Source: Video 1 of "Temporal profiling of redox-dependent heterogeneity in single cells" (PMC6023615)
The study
The authors use the glutathione redox sensor Grx1-roGFP2 with flow cytometry, cell sorting and microscopy to follow the oxidation state of individual budding yeast (Saccharomyces cerevisiae) cells as cultures age, and test what selected proteins do by deleting their genes.

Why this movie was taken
It is the wild-type (BY4741 background) reference for three companion movies of deletion strains (pnc1, hsp30 and dhh1 knockouts). Cells were kept at 30°C on synthetic medium and imaged on a confocal microscope every 5 min for 6 h; the methods describe slides coated with concanavalin A, which holds cells to the surface. The movie is a single grey panel that looks like transmitted light, with no fluorescence colour visible; whether these cells carry the sensor is not stated in the caption. The file has more frames than distinct images (about 74), so many frames are repeats. No clock or scale bar is printed, and the pixel size is not given.

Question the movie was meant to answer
How do wild-type cells behave over 6 h in number, division, size, shape and internal appearance, as a baseline for comparing the deletion strains?

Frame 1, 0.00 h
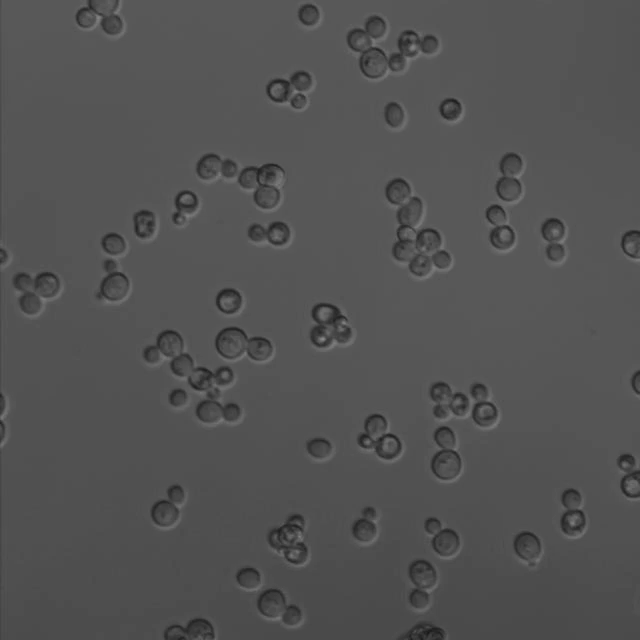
These are wild-type budding yeast, each a walled, turgid cell with a large vacuole, dividing asymmetrically. A mother commits to the cycle in G1, polarises growth to one site, pushes out a bud that receives a nucleus, vacuole and mitochondria, then separates from it by digesting the septum. The daughter is born smaller and normally must grow before budding itself. In other work on this strain background at 30°C, a cycle takes roughly one and a half to two hours in rich glucose medium and longer in synthetic medium, so six hours allows a few rounds. The movie sets that baseline of division, size and internal appearance for the deletion strains.

The population already looks like an unsynchronised, proliferating culture. Some cells are single and unbudded, a few carry tiny buds, and many are paired with a clearly smaller partner, either a large bud or a daughter still attached; transmitted light cannot show whether cytokinesis is complete. Clusters of three to seven cells probably combine recent relatives with cells that settled together. Large, smooth cells probably include older mothers. Some cells show a sharply bounded round interior, most likely the vacuole, while others look granular, though focus height contributes. Open space between groups leaves room for growth. Redox state cannot be read here.

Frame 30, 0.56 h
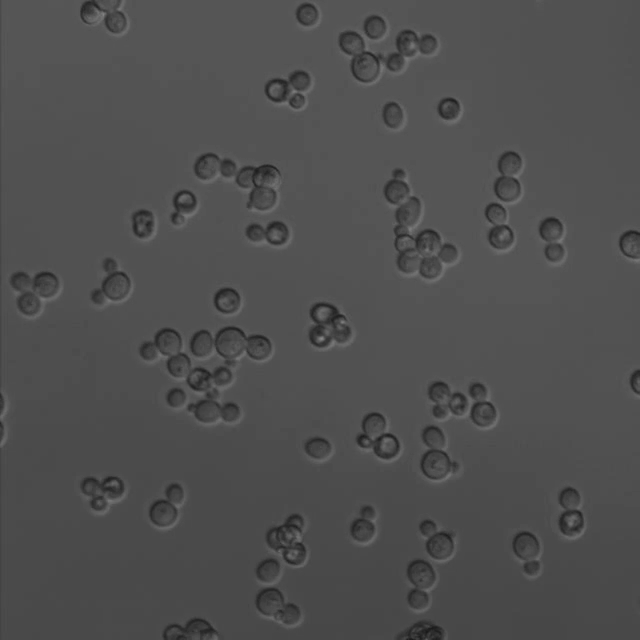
Several wild-type cells have passed Start and are budding, so the culture is cycling without a long lag. New buds appear on at least four large cells, including one in the central column and one in the lower right group, and two nubs present at the start have become distinct round buds, one now about half its mother's width. In budding yeast, Cdc42-polarised actin directs secretory vesicles to such sites, concentrating wall synthesis there while the mother's size stays nearly constant, as here.

Several mothers rebud while the smaller partner beside them, probably their last daughter, remains unbudded. That fits the daughter's longer G1, which depends on reaching size and on Ace2-dependent delay. Some textured, refractile cells show no bud growth and may be arrested or dying.

One single cell moved between groups and a trio entered from the edge while a pair left. Yeast cannot crawl, so these were carried passively; neither cell counts nor contacts reflect division alone.

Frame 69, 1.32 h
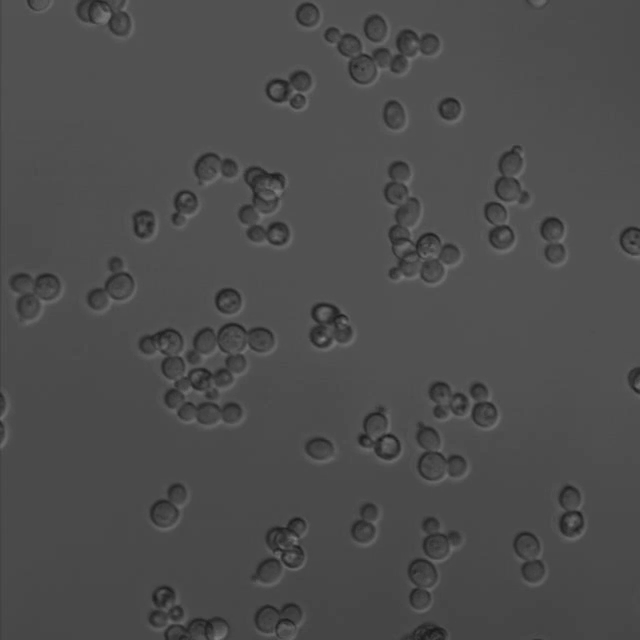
The wild-type cells are carrying their first wave of buds through S phase and mitosis, while another set passes Start. Buds that were nubs on the row-of-three mother, the top of the central column and the largest lower-right cell are now nearly daughter-sized, after about 45 min. Their mothers hardly enlarged, so secretion and wall synthesis are still directed mainly into the bud. Whether nuclei have divided or septa closed cannot be seen.

New buds emerged throughout the interval, so the culture remains asynchronous. In the large lower-right pair, the bigger cell budded before 0.56 h and its smaller oval partner only near the end. If they are mother and daughter, this supports the daughter's longer G1.

The textured, refractile cells mostly do not bud, but several are clearing. One in the top cluster, the large cell of the small lower-right group and an isolated cell beside the upper oval cell become smoother, while an equally textured single cell toward the left and the compact refractile group hardly change, so a focus shift is unlikely. The clearing cells are probably remodelling vacuoles or stores, so texture need not mean death. One refractile trio drifted to another group, again passively. Some clusters now overlap vertically, so growth is no longer confined to one plane.

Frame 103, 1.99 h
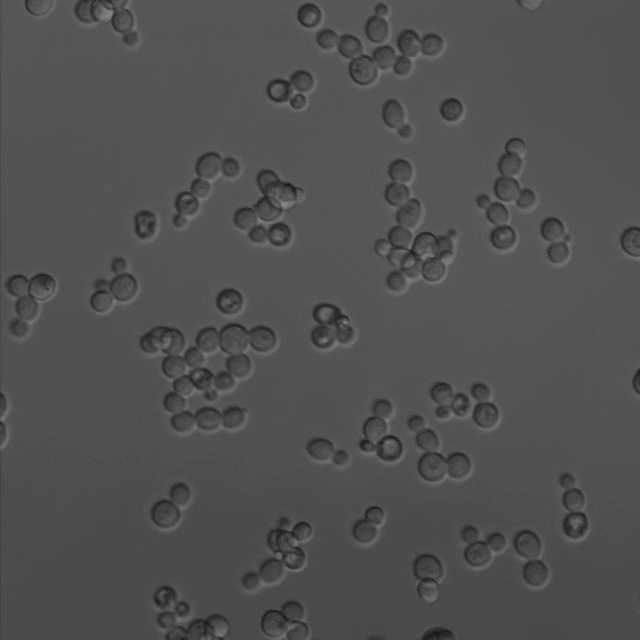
The culture has moved into a broad wave of budding as more cells pass Start. Two isolated oval cells, unbudded at 1.32 h, each push out a bud near one pole. One grows from a nub at about 1.4 h to roughly half its mother's width by 1.99 h. New buds also appear on the topmost central cell and on several paired cells, while earlier nubs become rounded buds.

At least one mother is already in her second round. The large cell between the left-edge trio and the left cluster carried a nub at 0.00 h and pushes out another beside that first bud at about 1.6 h, so its first daughter is probably complete although still touching. In haploids, landmark proteins acting through Rsr1 and Cdc42 normally place buds beside the birth or last division site, and this position fits, though scars are not visible here.

One large cell broke away from its neighbouring pair with both small partners attached. Because a yeast mother normally grows one bud at a time, one partner is probably a finished daughter still held by septal wall, whereas the contact that broke was probably weak adhesion.

Other small partners barely grow, consistent with a slow daughter G1. Most refractile, textured cells still do not bud. Stacked clusters tilt and rearrange, so cell counts there are uncertain.

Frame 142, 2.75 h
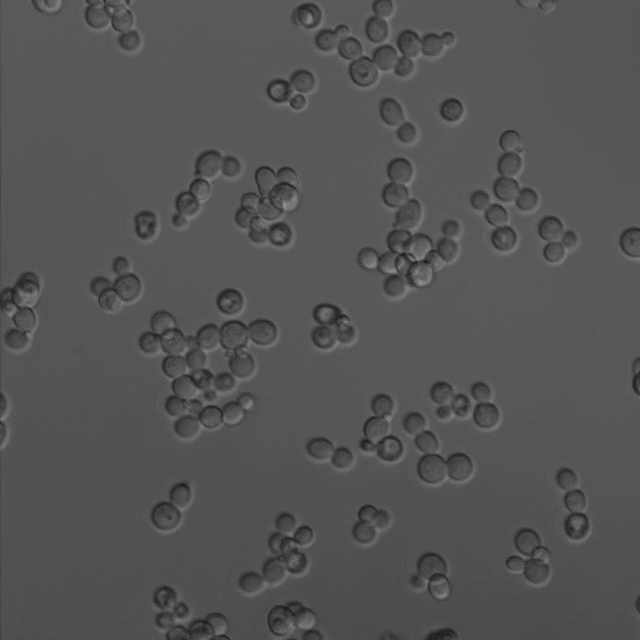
Several wild-type mothers are now in their second round while others still fill their first buds. The oval lower-right mother that carried a nub at 0.00 h makes a new bud at the neck at about 2.1 h, and the row-of-three mother, first budded at about 0.4 h, does so at about 2.5 h. The left cell of the top cluster, first budded at about 0.6 h, carries another nub by about 2.1 h. Bud-to-bud times are thus roughly 1.5 to 2.2 h if the same mothers made both.

In the first two families another bud appears minutes later at the same junction. One mother normally makes one bud at a time, so mother and daughter probably passed Start together. Both daughters were large, about 0.8 to 0.9 of their mothers' width. In other work G1 shortens as birth size rises, and the daughter-specific delay at equal size is only about 8 min in glucose (PMC2756959).

The buds on the two isolated oval cells reach roughly three-quarters of their mothers' width, the earlier about 80 min old. Some smaller partners also bud, including one in the top cluster and, by 2.75 h, that of the lower-left pair, ahead of its larger partner.

Most refractile cells remain unbudded, consistent with arrest or dormancy. One budding group was carried out of view, so the field's cell count underestimates proliferation.

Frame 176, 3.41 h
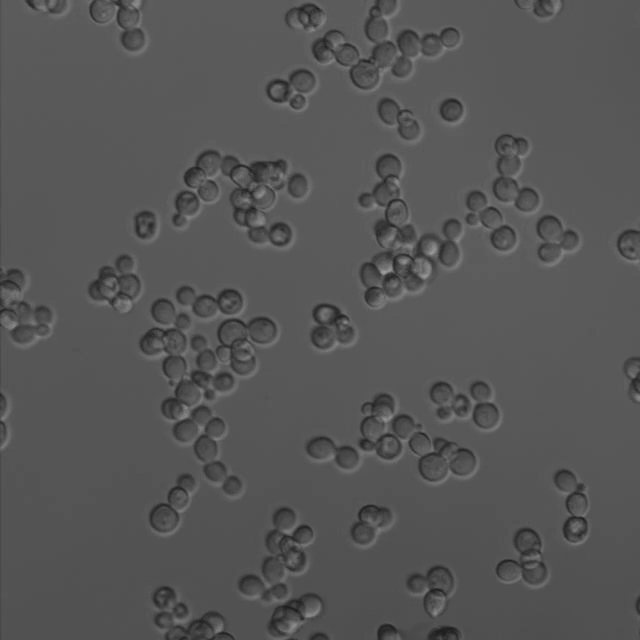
More wild-type mothers finish a budding cycle and begin the next, after very unequal intervals. The upper isolated oval cell first budded at about 1.6 h and pushes out a second bud beside the first at about 2.85 h, so its bud-to-bud time is about 1.3 h. The first daughter is presumably finished, although the two still touch. The other oval pair's bud keeps enlarging without a new one. The top cell of the original central column, budded at about 0.15 h, makes a side bud only at about 2.9 h. The largest lower-right cell, budded at 0.4 h, rebuds at its junction with its daughter at about 3.0 h, and another bud follows there by 3.3 h. These cells share medium, so the spread probably reflects size, age or internal state.

The tip bud of the top cluster enlarges. In the lower-left pair the smaller partner's bud grows while the larger partner stays unbudded, so the larger cell is not always first.

Crowding is now rearranging colonies. One left-cluster cell swings off its large neighbour with its growing bud, and a chain below tips upright, then settles outward into open space. New volume probably levers weakly attached cells apart.

Several refractile cells stay inactive, but so do some smooth ones. One mother in the right-hand group and her daughter have made no bud since that daughter emerged at about 0.9 h, so smoothness alone does not predict division.

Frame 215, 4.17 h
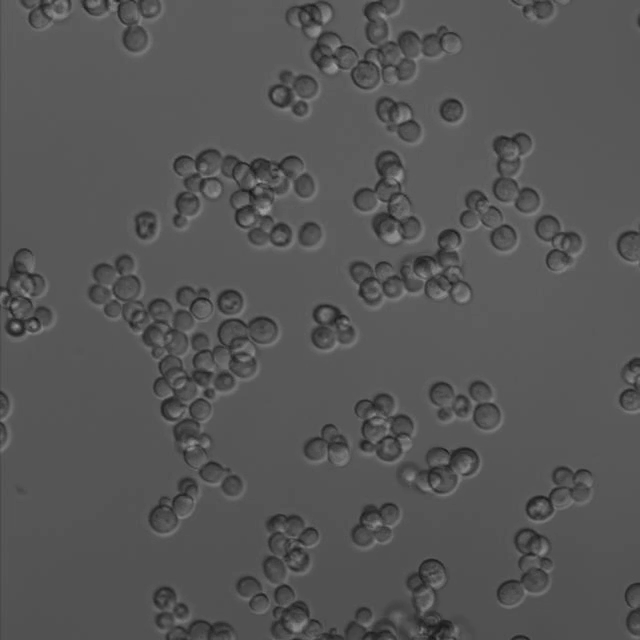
Second-round buds are now filling out, and more mothers are starting another cycle. In the upper oval pair, the bud that appeared near 2.9 h is almost full-sized by 4.17 h, and from about 4.0 h a new small bud lies beside the first daughter. If that daughter made it, it has completed its own G1. The lower oval pair lagged, but from about 3.6 h a new bud grows where mother and first daughter meet. That puts its bud-to-bud time at roughly 2.2 h, against about 1.3 h in the upper pair, if the same mothers made both, so individual cycles differ.

The large cell of the lower-left pair also buds, at about 3.75 h, an hour after its smaller partner. The central-column side bud approaches full size, and the lower-right chain gains two buds.

Added volume keeps remodelling the clusters. The left rosette opens outward until it touches its neighbour, while the large lower-right pair breaks free and rotates with its buds after 4.05 h. The suddenness suggests weak contacts giving way, though flow could contribute. Several refractile cells and one smooth single cell remain inactive.

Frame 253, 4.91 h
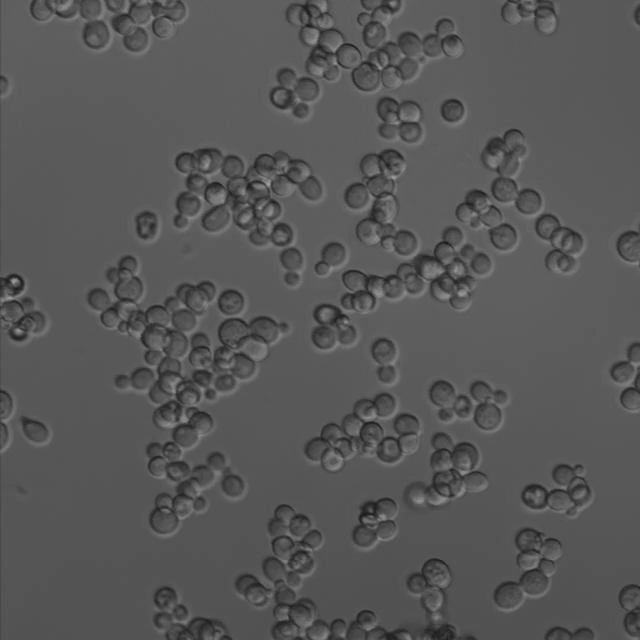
The wild-type culture is still cycling in its fifth hour, with new bud emergence overlapping the filling of older buds. In the quartet below the top cluster, the tiny bud grows to nearly the size of its neighbours in about 45 min. The nub at the top cluster's outer tip becomes a distinct bud of about three-quarters its mother's width. That pace matches earlier rounds, so these cells show no obvious slowing from nutrient depletion.

Late starters now join. In the small lower-right group, a smaller partner unbudded since 0.00 h buds at about 4.3 h. A second bud appears at about 4.8 h where it meets its large neighbour, which was textured at first and cleared early. If that neighbour made it, it was dormant or recovering, not dead. The smaller cell of the left-hand pair buds at about 4.4 h, having grown since 0.00 h from about four-fifths of its partner's width to match it. Its bud remains small, so long growth preceded Start. A smooth single cell, first seen beside the upper-left cluster near 4.0 h, lodges at its lower end and buds from about 4.3 h; its earlier history is unknown. Another isolated smooth cell and the refractile group stay inactive.

Loose budded cells now drift in, probably shed from colonies elsewhere and carried by flow. One passing cell looks pointed at 4.91 h but showed a small knob at its tip minutes earlier, so it is probably just starting a bud.

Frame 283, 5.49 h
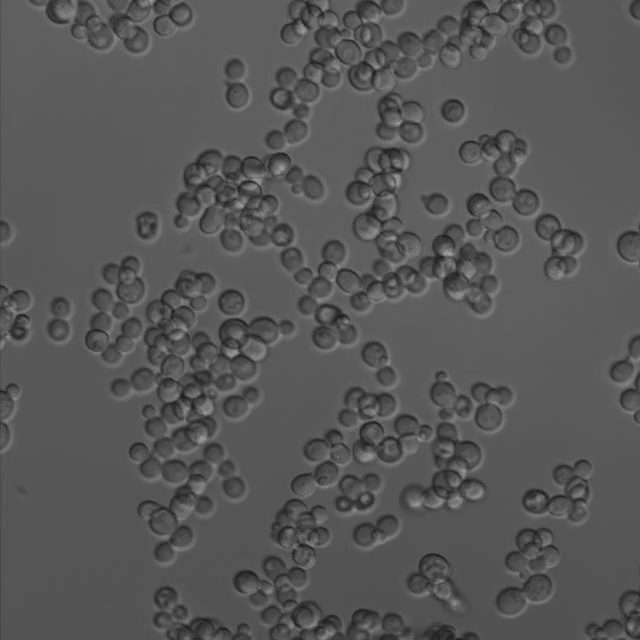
The culture is still budding in its sixth hour, so cell-cycle entry has not stopped. The large cell that sat unbudded in the small lower-right group passes Start: a nub appears at its free end at about 5.1 h and is a small round bud by 5.49 h. In the right-hand group, a large round cell buds at about 5.0 h. Both were textured or refractile at 0.00 h and later cleared, so that appearance was a reversible, inactive state in them. The small bud on the lower-right group's other cell meanwhile nearly reaches mother size. The left-hand pair's bud lagged, but grows from about a third to half its mother's width, so it was slow rather than stalled.

Colonies keep unfolding as well. By 5.2 h a compact lower-centre cluster swings two of its cells out into open space, and the left rosette breaks into a looser ring. Added volume probably strains weak contacts, as before, though flow may help.

Budded pairs lodge beside colonies, and the upper-right crowd gains cells faster than division alone could supply. The passing pointed cell shows a distinct round bud by 5.0 h before it leaves, so its point was a young bud and not a pheromone response. The isolated smooth cell and the single refractile cell remain inactive.

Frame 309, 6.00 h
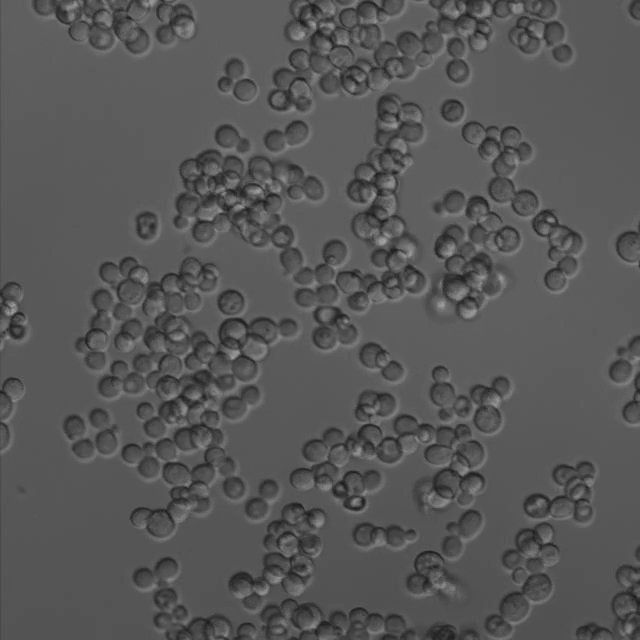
The wild-type culture ends its sixth hour still entering new cycles, with no visible sign that nutrients or crowding have halted growth. In a drifted-in pair above the upper-left cluster, a nub at the junction becomes a round bud by about 5.6 h. The outer cell of a short lower chain carries a bud by about 5.75 h, and a nub appears on a smooth cell in the central chain at about 5.82 h. The small lower-right group's tip bud enlarges to roughly 70% of its mother's width, while its mother stays about the same size, again consistent with bud-directed secretion. A passing cell with a pointed nub lodged beside the right-hand colony, and that nub rounded into a bud by 6.00 h.

One cell goes the other way. In the right-hand chain, a smooth cell turns strongly refractile from about 5.6 h, gains a bright inclusion and has a ragged outline by 6.00 h, while the cell next to it stays smooth. It is probably dying, perhaps with a collapsing vacuole, although no dye reports viability here.

Two colonies shed or swing out cells, some now lifted out of focus, and a budded pair appears beside the upper-left cluster by 5.82 h, so cell number here still mixes division with transport. The isolated smooth cells and single refractile cell never budded visibly: proliferation is sustained but uneven.

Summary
Budding yeast multiply by directing Cdc42-polarised secretion and wall synthesis to one site, so a mother builds a smaller daughter while hardly growing herself. These wild-type cells began as an asynchronous culture of singles, pairs and small clusters, and many new buds were visible by 0.56 h. The first buds were nearly daughter-sized by 1.32 h, and a broad wave of budding followed at about 2 h. Second-round buds began at about 1.6 h on one mother that carried a nub at the start, and by 2.1 to 3.6 h on at least six others. Bud-to-bud times ranged from roughly 1.3 to 2.75 h if the same mothers made both. In several families mother and a large daughter probably rebudded within minutes of each other, as expected if size shortens a daughter's G1. Budding continued to 6.00 h without obvious slowing. Colonies became crowded and partly stacked, and they opened, rotated and shed cells, probably as new volume strained weak contacts. Flow also carried cells in and out. A minority stayed unbudded throughout, some resumed only after 4 h, and one smooth cell turned refractile and probably died after about 5.6 h.

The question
The movie answers this partly. Division is clear: buds appear and fill out throughout. About 100 cells and buds are visible at 0.00 h. The area cells cover rises about 1.5-fold by 3 h, 2.4-fold by 5 h and 3.6-fold by 6.00 h. Stacking hides growth and drift adds cells late, so this is not a true growth rate. Cells stay round to oval, with no filamentous growth. Budding mothers change little in size, daughters start smaller, and some unbudded partners grow to mother size before budding. Many growing cells look smooth, but some textured cells later divide and some smooth ones do not. Without a scale, absolute size is unavailable; without fluorescence, so are redox state, viability and septum closure. In single fields of the companion movies, covered area by 3 h rose about 1.8-fold for the pnc1 and hsp30 deletions, which started denser, but only 1.2-fold for dhh1, and 1.6-fold by 6 h. Only dhh1 looks slower than wild type here; replicates at matched density are needed.

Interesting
1. Some silence was reversible. Three large cells to the right of centre were textured or refractile at 0.00 h, became smooth over roughly one to four hours and carried or bordered new buds only at about 4.8 to 5.1 h. Equally textured neighbours did not change, so focus is an unlikely cause. This suggests dormancy with slow recovery for some cells, death or deep arrest for others. I am fairly confident of the clearing and late budding, less so of the cause. A viability dye, vacuole and lipid dyes, a Whi5 reporter and Grx1-roGFP2 in the same cells would test it.

2. One smooth mother in the right-hand group budded at about 0.9 h, yet neither she nor that daughter budded again by 6.00 h, although the daughter grew to her size. Growth without Start may mark a damaged or oxidised lineage; that is a guess. Whi5 and redox imaging of such pairs would test it.

3. Two isolated oval cells began budding within about 15 min of each other, but one rebudded after about 1.3 h and the other after about 2.2 h. Age, size or redox state could set this. I am moderately confident, since parentage is inferred; bud-scar staining, a septin marker and lineage tracking would test it.

